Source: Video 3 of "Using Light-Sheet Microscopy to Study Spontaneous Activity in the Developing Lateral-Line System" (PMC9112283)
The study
The authors use genetically encoded calcium indicators and a dual-view light-sheet microscope (diSPIM) to record calcium in living zebrafish larvae without any applied stimulus. They look at neuromasts, the lateral-line organs made of sensory hair cells surrounded by supporting cells, and at the efferent terminals that contact hair cells.

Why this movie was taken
It is part of the basic description of supporting cells. It shows one developing neuromast at day 3, with no drug treatment described for this movie. Larvae were immobilised by pinning and an α-bungarotoxin injection. Cytosolic GCaMP6s (brighter when calcium rises) is expressed under a supporting-cell promoter. Single panel: a partial maximum projection from one microscope arm, one volume every 3 s; the printed clock runs from 6 to 900 s. Grayscale intensity is shown with the FIJI 16 colors table: black and blue are low; yellow, red and white are high. Colour shows intensity, so resting brightness also contributes. Scale bar 5 µm.

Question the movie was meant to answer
Does calcium in supporting cells of a developing neuromast change over time without stimulation, and if so, where and when?

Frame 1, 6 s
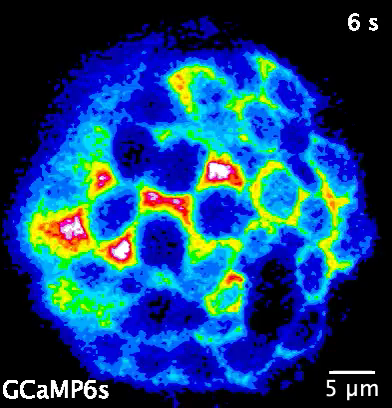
A neuromast senses water movement with mechanosensory hair cells, each held in place by supporting cells. Supporting cells keep up the local ionic and metabolic environment and also act as progenitors; at day 3 the organ is still adding hair cells. In other developing sensory epithelia, notably the cochlea, supporting cells fire spontaneous calcium transients, often through ATP receptors, IP3-driven release from the endoplasmic reticulum and gap-junction spread. This recording asks whether neuromast supporting cells do something similar with no stimulus applied.

GCaMP6s fills the supporting-cell cytosol. Several cells on one flank appear as thin rings around dimmer interiors, as expected if the sensor is largely excluded from their nuclei. The rounded dark profiles about 5 µm wide near the centre are probably unlabelled hair cells, because bright wedges of supporting-cell cytoplasm are squeezed between them. Cells toward the rim are mostly dim, though position alone does not identify them as mantle cells.

The supporting cells already differ strongly: a few central wedges and one cell nearer the margin are very bright, while many neighbours stay low. These could be cells with raised calcium, or simply cells with more sensor or thicker cytoplasm. One time point cannot separate these; brightness that rises and falls within a cell would indicate calcium signalling.

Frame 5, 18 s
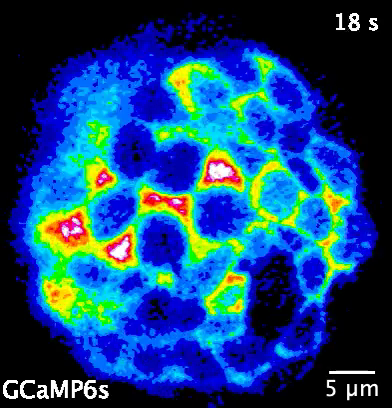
Calcium is probably beginning to rise in a few supporting cells near one margin, while most of the organ stays at its starting level. In the dim cells flanking the upper hair-cell profiles, GCaMP6s signal is nearly flat until 12 s, then strengthens and spreads toward the rim by 18 s. A small patch of supporting-cell cytoplasm between two central dark profiles and a marginal cell on the lower flank also brighten over these 12 s. These patches are separated, so nothing yet shows a wave passing from cell to cell.

Changes over several seconds would suit slow calcium release from the endoplasmic reticulum, but the source is untested here. The rises are modest, and a slight tissue shift could contribute, although most neighbouring cell outlines hold still.

The brightest central wedges barely change, so they are not firing brief transients here; steady high calcium, more sensor or thicker cytoplasm all remain possible.

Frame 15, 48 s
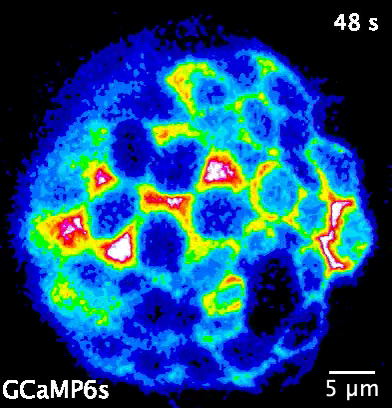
One supporting cell at the margin now produces the clearest calcium rise so far. Its GCaMP6s signal is near its starting level until 39 s, climbs by 42 s and is very strong by 48 s. The thick inner crescent of cytoplasm brightens most, but the cell's dimmer interior, probably its nuclear region, rises too, so calcium is probably up throughout the cell. Adjacent cells change little, arguing against a broad wave through gap junctions so far. Release from internal stores or calcium entry could each produce this rise.

The weaker rises seen earlier have largely faded. On the opposite flank, the upper cell loses signal after about 27 s, while cytoplasm just below it peaks near 33 s and then declines. The fall with cell outlines in place supports real, reversible transients. That order could mean cell-to-cell spread, but two independent events would look the same. Cytoplasm bordering the upper hair-cell profiles also brightens gradually, whereas the brightest central wedges stay high.

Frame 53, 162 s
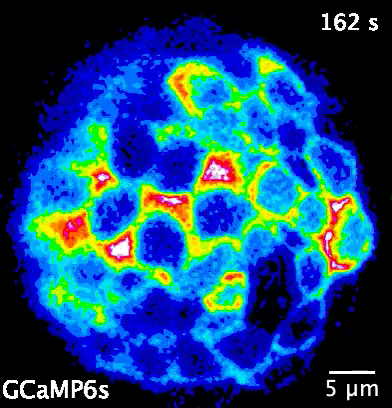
Individual supporting cells are firing repeated calcium transients, mostly on their own schedules. The wedge beside the upper hair-cell profiles, whose slow brightening I noted earlier, is the busiest. Its GCaMP6s signal partly saturates at 63, 84, 108 and 138–141 s and falls back close to its starting level before each new firing, so it fires every 20–35 s. That needs prompt clearance, probably by pumps, and a calcium source that can be reused quickly.

A cell about 9 µm away, toward the margin, starts to brighten with the wedge at 60 s, saturates through most of its body by 69–72 s, has a smaller second rise at 84 s and is low by 96 s. It ignores the wedge's firings at 108 and 138 s, so any ATP or gap-junction link is not obligatory. A separate rim cell surges at 114 s.

The marginal cell that rose at 48 s has recovered by 63 s, swells weakly near 90 s, brightens at 138 s and is strongest at 156–162 s, in its dimmer interior too. Its upper neighbour peaks at 138–141 s and has fallen as the marginal cell reaches its main peak. That order could be cell-to-cell signalling, but the marginal cell's first transient had no comparable rise in this neighbour. The brightest central wedges still show no clear transients.

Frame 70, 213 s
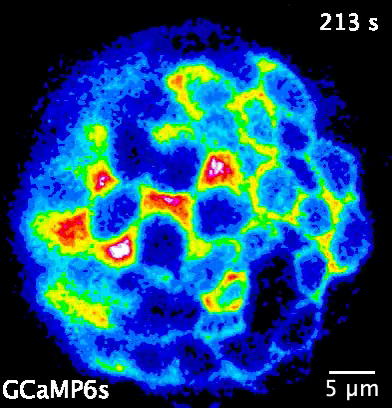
The two most active supporting cells surge again in sequence, while calcium also rises briefly at several separate sites. The cytoplasm wedged against the upper hair-cell profiles is low at 180 s, saturated at 186 s and back down by 195 s, about as strong as its firing at 63 s. The neighbour toward the margin begins to brighten at 198 s, is saturated throughout at 201–204 s, and by 213 s has fallen to a moderately bright ring. Its dim interior fills too, so calcium probably reaches the nuclear region, although the projection could add cytoplasm from above or below. Cooperative store release could explain the surge, and the fast recovery implies strong clearance.

This neighbour also surged shortly after the wedge near 63–72 s, so ATP or gap-junction signalling is possible. The wedge rises again, modestly, at 204 s; light blurring from the saturated cell could add to that.

The small patch between two central dark profiles that brightened near 15 s now flares to a peak at 171 s and is nearly recovered by 183 s. The marginal cell recovers over about 15 s. On the opposite lower flank, cytoplasm near the rim jumps between 207 and 210 s and is easing by 213 s, with a weaker patch at the rim below it. The brightest central wedges remain steady.

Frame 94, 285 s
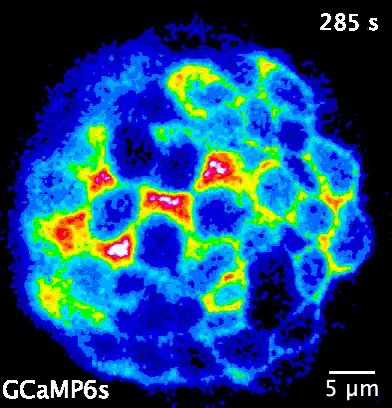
The wedge and its neighbour toward the margin fire strongly together, strengthening the suggestion that they are functionally linked. The wedge's GCaMP6s signal is already rising at 225 s, while the neighbour is low; the neighbour then saturates abruptly at 231 s, both are saturated at 234–237 s, and both have recovered by 249 s. The wedge has risen with or before this cell in all three of its surges, which would fit ATP or gap-junction signalling. However, the wedge also fired alone near 108 and 140 s, and a smaller wedge transient at 255 s again brings no comparable surge in the neighbour, so any link does not work every time. Weaker brightening of cytoplasm between them could be calcium spread or blurred light.

The neighbour's repeat, about 30 s after its previous surge, means its calcium source can be reused quickly; refilled internal stores are one possibility.

On the opposite lower flank, the rise seen at 210 s is gone by 219 s, then cytoplasm nearer the rim brightens by 282 s and stays raised at 285 s. The brightest central wedges stay steady, increasingly favouring high sensor or thick cytoplasm, though sustained calcium remains possible.

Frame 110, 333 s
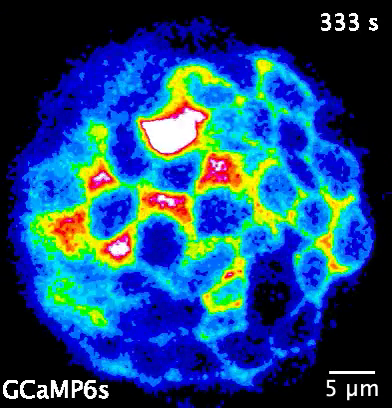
The supporting-cell wedge against the upper hair-cell profiles fires its largest calcium surge so far after more than a minute of quiet. Its GCaMP6s signal is near its starting level through 327 s, bright at 330 s and saturated by 333 s over about 20 µm², more than twice the area saturated in any earlier firing. The rise therefore takes about 6 s. Its firings have been 20–50 s apart until now, and this longer pause precedes a bigger release, as fuller stores would allow. Irregular spacing suits a cell that fires whenever release crosses a threshold better than a fixed-period clock.

The bright area extends into previously dim space and a lobe toward the ringed cell above. Part of that space may be this cell's own low-calcium cytoplasm, though saturation and blur enlarge it.

The neighbour that surged with the wedge earlier is separate from that ringed cell and shows no response at 333 s. It brightened slightly by itself around its ring at 312–315 s, so it can be active without the wedge.

The opposite lower flank peaks at 291 s and fades by about 306 s, and cytoplasm on the flank above it rises briefly near 324 s. The brightest central wedges stay steady.

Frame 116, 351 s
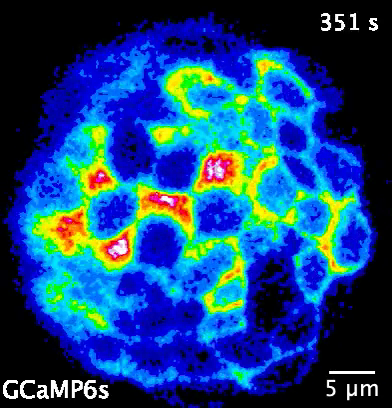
The wedge of supporting-cell cytoplasm against the upper hair-cell profiles clears its calcium, while its usual neighbour gives only a weak, late rise. The wedge's GCaMP6s signal stays saturated through 345 s while the saturated area shrinks, then falls steeply to a small, moderately bright patch by 351 s. This surge outlasts the one at 186 s, which had recovered by 195 s, so either release lasted longer or more calcium had to be cleared. Saturation hides the true peak, and slow unbinding of calcium from GCaMP6s would stretch the tail.

The neighbour toward the margin is still low at 339 s, then brightens around its ring and slightly in its interior at 342–348 s and is nearly back by 351 s. It does respond about 9 s after the wedge saturates, but far below its surges at 204 and 234 s. A delayed ATP or gap-junction signal that fails to trigger full release would fit; so would independent firing.

The marginal cell also rises modestly, beginning near 333 s and peaking at 342–345 s, and faint cytoplasm at the upper rim is brighter near 348 s. These overlap in time without an ordered front crossing the cells between them. The brightest central wedges remain steady.

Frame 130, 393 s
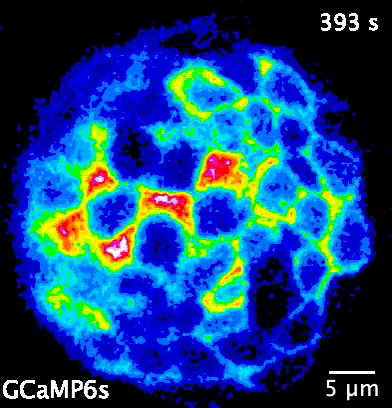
The supporting cells enter a quieter spell, with no large surge evident from 351 to 393 s. The wedge against the upper hair-cell profiles finishes recovering: its GCaMP6s signal drops to a faint patch by 357 s and stays low, so the moderately bright patch at 351 s was still the tail of its transient. The neighbour toward the margin is also back near its starting level by about 354 s and does not follow its weak rise with a full surge. Refilling stores or recovering release channels could explain the silence, but so could a threshold that simply has not been reached.

Activity has not stopped. On the opposite lower flank, a band of cytoplasm near the rim changes little through 381 s, brightens sharply at 384–387 s and is already fading at 390–393 s. It is the same band that jumped at 210 s, so this part of the flank produces repeatable fast transients as well as slower swells. It fires while the wedge is quiet, which favours local triggering over an organ-wide signal. The brightest central wedges flicker slightly, without a clear transient.

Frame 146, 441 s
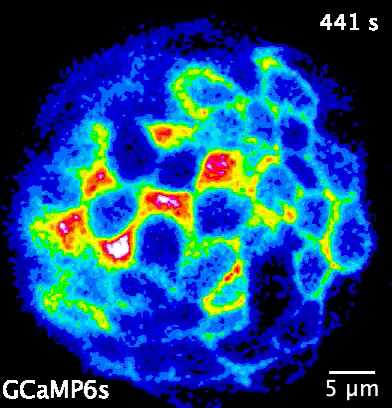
The supporting-cell wedge against the upper hair-cell profiles ends its quiet spell with a new calcium rise. Its GCaMP6s signal stays at a faint, flat level through 438 s, then is strong across the whole wedge by 441 s. This is more than 100 s after its last surge began, extending the irregular spacing and fitting threshold-triggered release after a pause in which stores may have refilled. It is not yet saturated, so it could still be climbing, or this could be a smaller event like the one at 255 s. The neighbour toward the margin shows no rise, so the wedge is again active alone or first.

On the opposite lower flank, the active spot changes between events. The part nearest the rim brightens at 399–402 s, after the band beside it, which fired at 384 s, has eased; that band brightens again at 426 s and weakens by 441 s. Neighbouring cells, or separate parts of one cell, are probably firing in turn here. These repeats while the wedge is silent further support local triggering. The brightest central wedges only flicker.

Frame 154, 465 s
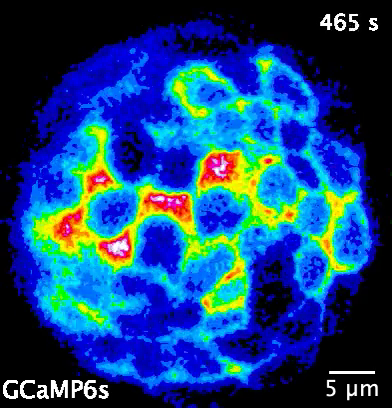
The supporting-cell wedge against the upper hair-cell profiles completes a full surge, so the rise at 441 s was its leading edge. Its GCaMP6s signal jumps to saturation over about 25 µm² by 444 s, its widest yet, shrinks to a small bright core by 450 s and is low by 462 s. That jump within 3 s, after a slower foot, suits regenerative store release, with calcium promoting further release, though rapid entry is possible. The surge is briefer than the one at 333 s, so release or clearance varies between firings. The neighbour toward the margin shows no clear rise, further weakening the case for a reliable link. The ringed cell just above brightens only on its side touching the wedge and fades with it, as blurred light or limited spread would.

At the side margin, the inner cytoplasm of what is probably the cell that fired at 48 s rises modestly, peaks near 456 s and then eases. It also rose after the 333 s surge, peaking about 12 s later both times, but it has fired without a preceding wedge surge as well. A small patch at the lower rim climbs from about 456 s and is still bright at 465 s. Spreading ATP could produce these delays, but the distance and the cells' independent histories make local triggering at least as likely.

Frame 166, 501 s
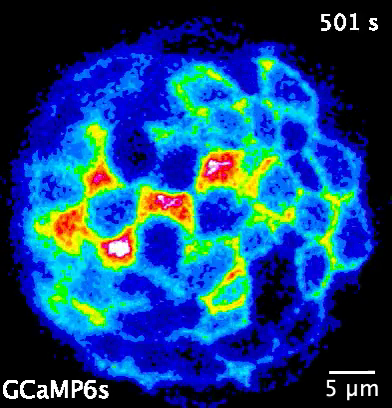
The supporting cells are mostly recovering, with no large surge between 465 and 501 s, so this is another quiet spell with only small, local calcium changes. The patch at the lower rim peaks near 468–471 s, then falls to near its surroundings by about 483–486 s, confirming that its late rise was a reversible transient. The inner cytoplasm at the side margin dims more gradually, with a small bump at 468 s, perhaps because its calcium entry or release tails off slowly.

The wedge against the upper hair-cell profiles gains only a slightly brighter patch at about 483–492 s and does not surge. This could be a subthreshold release or the foot of another firing. The neighbour toward the margin stays low.

On the opposite flank, lower cytoplasm near the rim brightens at 489–495 s and is easing by 501 s, while a marginal cell above it develops a faint ring around a dim interior. Neighbour signalling is possible, but both rises are weak and could be independent. The brightest central wedges only flicker.

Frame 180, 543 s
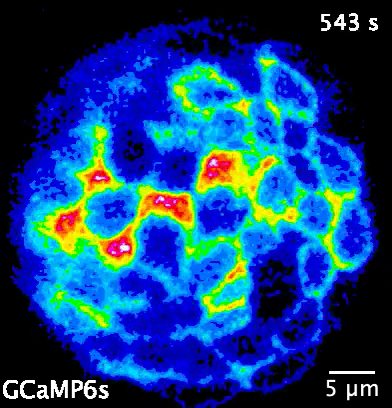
The supporting cells stay in a quiet spell, broken by small calcium rises in single cells near the edge. Cytoplasm at the upper rim, beyond the ringed cell above the wedge, is dim at 507 s, carries a clear crescent of GCaMP6s signal at 516 s, is weaker at 519 s and is dim again by 522 s. This is probably a flattened peripheral cell firing alone, perhaps a mantle cell, though position cannot identify it. The central hair-cell profiles hold still at that moment, so whole-organ movement is unlikely, but a local shift of rim tissue remains possible.

At the side margin, the marginal cell rises slightly at 519–525 s and its upper neighbour brightens modestly around 528–531 s and fades, so this pair remains active at a low level.

The wedge against the upper hair-cell profiles stays at its faint baseline. The patch near 483 s was therefore not the foot of an imminent surge, and a subthreshold release fits better. Its neighbour toward the margin stays low.

On the opposite flank, the marginal cell's faint ring fades by about 513 s and the lower cytoplasm eases, so both recover without spreading. The brightest central wedges only flicker.

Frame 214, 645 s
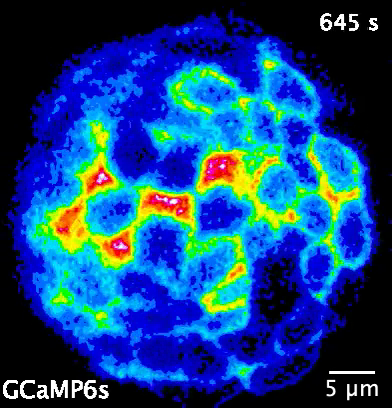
Supporting cells in several separate places raise calcium together around 612 s, ending a quiet spell with only small single-cell rises, such as the marginal cell's at 549–552 s, about 20 s after its upper neighbour's. The upper-rim crescent seen at 516 s returns at 609–612 s, the ringed cell above the wedge strengthens at 612 s, and cytoplasm near the opposite lower rim brightens; all are lower again by 624 s. The rises build and fade over several time points while the central hair-cell profiles hold still, so tissue movement is an unlikely explanation, but a shared ATP signal and chance both remain possible. The upper wedge and its neighbour toward the margin stay low, so neither drives this episode.

The outermost of the very bright wedges climbs from about 597 s, peaks at 615 s with a saturated core and by 627 s has fallen. I grouped these wedges as merely flickering, but this one does signal, so its brightness is not only sensor or thickness.

By 645 s, the upper neighbour of the side-margin cell has brightened in both ring and interior, having been low at 627 s. The marginal cell's interior stays dim, so no spread is visible yet.

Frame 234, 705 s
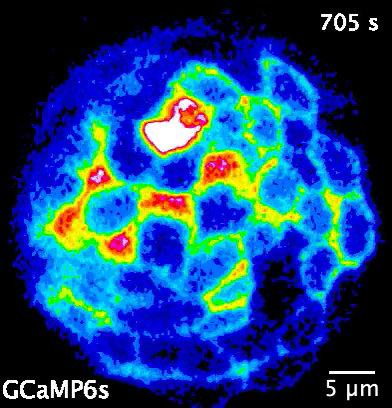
The supporting-cell wedge against the upper hair-cell profiles fires again after its longest pause so far, about 260 s since the surge at 444 s. Its GCaMP6s signal is faint and flat through 696 s, barely raised at 699 s, and largely saturated by 702–705 s, so the main rise takes 3–6 s. This fits threshold-triggered release better than a steady timer, though only calcium crossing threshold is inferred, not store refilling.

The surge has a less bright pocket within its upper lobe, possibly the firing cell's nuclear region, which would make the wedge part of a larger cell body. The neighbour toward the margin shows no clear response, its slight brightening being small enough for blurred light, so the wedge is again alone or first.

The side-margin cell's upper neighbour loses its signal by about 654–660 s. The marginal cell then brightens only slightly near 666 s and 693–699 s, too weakly to show spread. On the opposite flank, cytoplasm outside the outermost bright wedge rises briefly near 669 s, and the lower flank strengthens only slightly near 696 s, just before the wedge fires. These weak changes have no clear relation to the wedge's surge.

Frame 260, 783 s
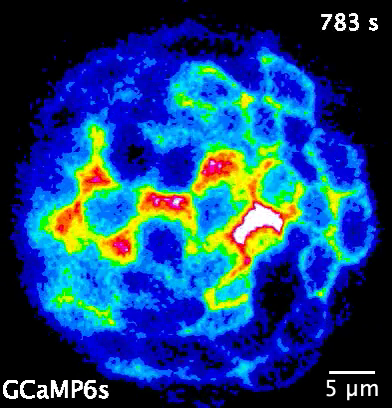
Calcium activity moves through supporting cells in several parts of the organ, mostly as separate local firings. The wedge against the upper hair-cell profiles falls from saturation to a moderate patch by 714 s, swells at 720–723 s, partly saturates again at 729 s and is low by 741 s. Second firings also came about 20 s after its 63 and 234 s peaks, so stores may retain or regain enough calcium for a smaller release.

The outermost very bright wedge saturates at the same moment, 729 s, but stays high until 747 s and returns near its earlier level by 756 s. This second, longer transient confirms that it signals, although its high resting brightness may still reflect sensor or thickness. The match in timing could be chance, since the two have fired separately.

A ringed cell between the central wedges and side margin brightens from about 756 s, in its interior as well as along its inner edge, and is strongest at 771 s. By 780 s it is declining while previously dim cytoplasm just below it has saturated within 3 s and a thin strand leading away is brighter. Store release could explain so sharp a rise. The order fits ATP or gap-junction signalling between neighbours, but independent firing, or two regions of one cell overlapping in the projection, remains possible.

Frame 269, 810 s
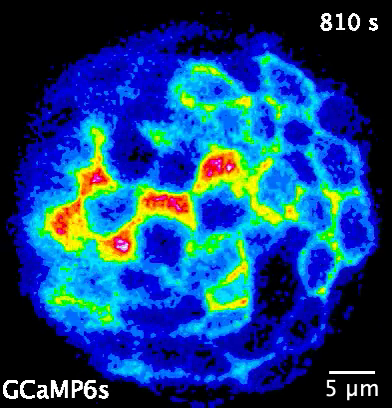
The supporting-cell cytoplasm that surged beside the side-margin ringed cell clears its calcium within about 12 s, and no new large surge replaces it. Its GCaMP6s signal is still saturated but smaller at 786 s, moderate by 792 s and mostly dim by 798 s, with neighbouring outlines in place. This fast recovery again points to strong clearance, probably by pumps, although saturation hides the true peak. The ringed cell itself returns to its usual level by about 792–795 s, so the two recover together.

The strand leading away loses signal with the surge, so it may be a process of the same cell, although blurred light could add to it. The bright V-shaped cytoplasm at its far end was about as bright before the surge and stays so to 810 s. It therefore is not lit by the surge, and high resting sensor or thick cytoplasm fits better than a separate calcium rise. No clear onward spread appears.

The wedge against the upper hair-cell profiles regains only a small patch by 810 s, perhaps a subthreshold release.

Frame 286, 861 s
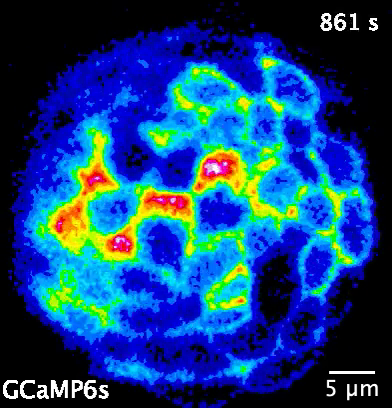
The supporting-cell wedge against the upper hair-cell profiles fires a modest calcium transient, then hovers at a raised level. Its small GCaMP6s patch at 810 s becomes strong by 813–816 s, spreading over the wedge and into the lobe around its dimmer pocket, and is back to a small patch by 822 s. It never saturates, so this is a weaker whole-cell release than its earlier surges, although more than 80 s of rest preceded it. A long pause therefore does not guarantee a large release. The patch afterwards strengthens slightly around 825–834 s, weakens near 843 s and is back at 852–858 s; small subthreshold releases would fit these changes. The neighbour toward the margin does not follow.

The ringed cell above the wedge brightens slightly around its ring at 846–852 s, with the wedge near its lowest, so it can change independently.

The V-shaped cytoplasm left bright after the surge near 783 s remains at the same level to 861 s. That steadiness supports abundant sensor or thick cytoplasm, though sustained calcium is not excluded.

Cytoplasm near the lower rim, below the outermost very bright wedge, looks broader and brighter at 861 s. This may be a local rise beginning, but one time point cannot establish it.

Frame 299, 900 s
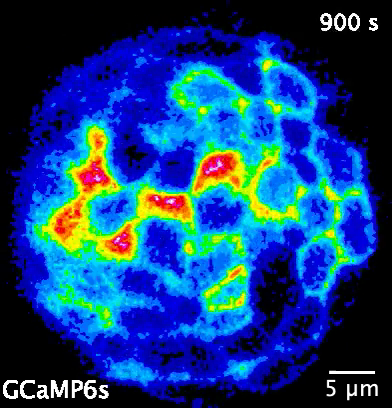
A very bright supporting-cell wedge, just above the outermost one, fires a brief calcium transient. Its GCaMP6s signal is near its usual level at 888 s, saturated at 894 s and mostly recovered by 900 s. The stalk reaching from it toward the rim brightens too and is still slightly raised, so the stalk is probably part of the same cell. High resting brightness therefore does not rule out signalling here. The adjoining outermost wedge barely changes, so no spread is visible.

The wedge against the upper hair-cell profiles fades by 873 s, fires another small transient that peaks at 885 s and fills the lobe around its dimmer pocket without saturating, and is faint again by 894 s. Its neighbour toward the margin does not follow. The lower-rim brightening at 861 s had weakened by 867 s, so it was not the start of a sustained rise.

Over 15 minutes, these unstimulated supporting cells signalled irregularly and mostly locally, with some neighbouring cells occasionally active together. Limited spread is also reported for supporting cells of the neonatal mouse vestibular organs, unlike the cochlea (PMC8455828). The calcium source and any ATP or gap-junction coupling remain untested here.

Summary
Supporting cells surround the neuromast's hair cells, probably the unlabelled dark profiles here. Over 15 minutes without stimulation, individual supporting cells raised and cleared cytosolic calcium, mostly on separate schedules. A side-margin cell fired near 48 s and again by 159 s. The wedge of cytoplasm against the upper hair-cell profiles was the most active site, with peaks reaching saturation near 63, 84, 108, 140, 186, 234, 255, 333, 444, 705 and 729 s and weaker transients near 813 and 885 s. A neighbour toward the margin surged near 72, 204 and 234 s, each time with or just after the wedge, responded weakly at 342 s and then stayed quiet through the wedge's later surges. The opposite lower flank produced repeated brief rises. Later, large rises appeared in the outermost very bright wedge (615 and 729–747 s), in cytoplasm beside the side margin (783 s) and in another very bright wedge (894 s). Several separate sites brightened together near 612 s, but no wave crossed the organ. Sharp rises to saturation suit threshold-triggered store release, and rapid recovery implies strong clearance; neither mechanism was tested.

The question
Yes: calcium changes over time in these unstimulated supporting cells, and the movie answers this clearly for this organ. The best evidence is the upper wedge, low at 285 s, rising at 441 s, saturated at 705 s and low again at 900 s, while surrounding cell outlines stay in place. Activity also occurs at the side margin, rim, lower flank and among the very bright wedges, at irregular times separated by quiet spells such as 465–501 s. "Where" is answered only partly, because a partial projection can overlap or miss cells and position does not identify subtypes. Steady brightness alone cannot establish high calcium. One neuromast cannot show how typical this is.

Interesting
1. The upper wedge fires far more often than other cells, at first every 20–50 s and later with pauses of about 80, 110 and 260 s. It may be unusually excitable through its developmental state or hair-cell contact; the slowing could be chance or run-down. Irregular intervals are also typical of IP3-driven calcium spikes in cultured cells (PMC12373179). Repetition is certain, its cause unknown. Longer recordings, followed by lineage tracing and hair-cell ablation, would test this.

2. Through 729 s, longer pauses preceded larger wedge surges: about 1–7 µm² saturated after pauses under 50 s, and 17–25 µm² after 78 s or more. Small second firings followed about 20–25 s after the 63, 234 and 705 s peaks. Stores that need time to refill would fit, but the last two transients were weak despite pauses over 70 s, so confidence is moderate at best. Imaging store calcium alongside cytosolic calcium, with blocked IP3 receptors or SERCA pumps, would test this.

3. All three of the neighbour's surges came with or within about 15 s after a wedge firing, and its weak 342 s rise came 9 s after one, yet most wedge firings went unanswered and the neighbour brightened slightly alone near 315 s. Conditional coupling is plausible, and it may weaken with time; with few events, coincidence remains possible. A marginal cell likewise tended to rise about 20 s after its upper neighbour (159 after 140 s, 549 after 531 s), but not always. Uncaging calcium or IP3 in one cell, with and without ATP-receptor or gap-junction block, would distinguish these.

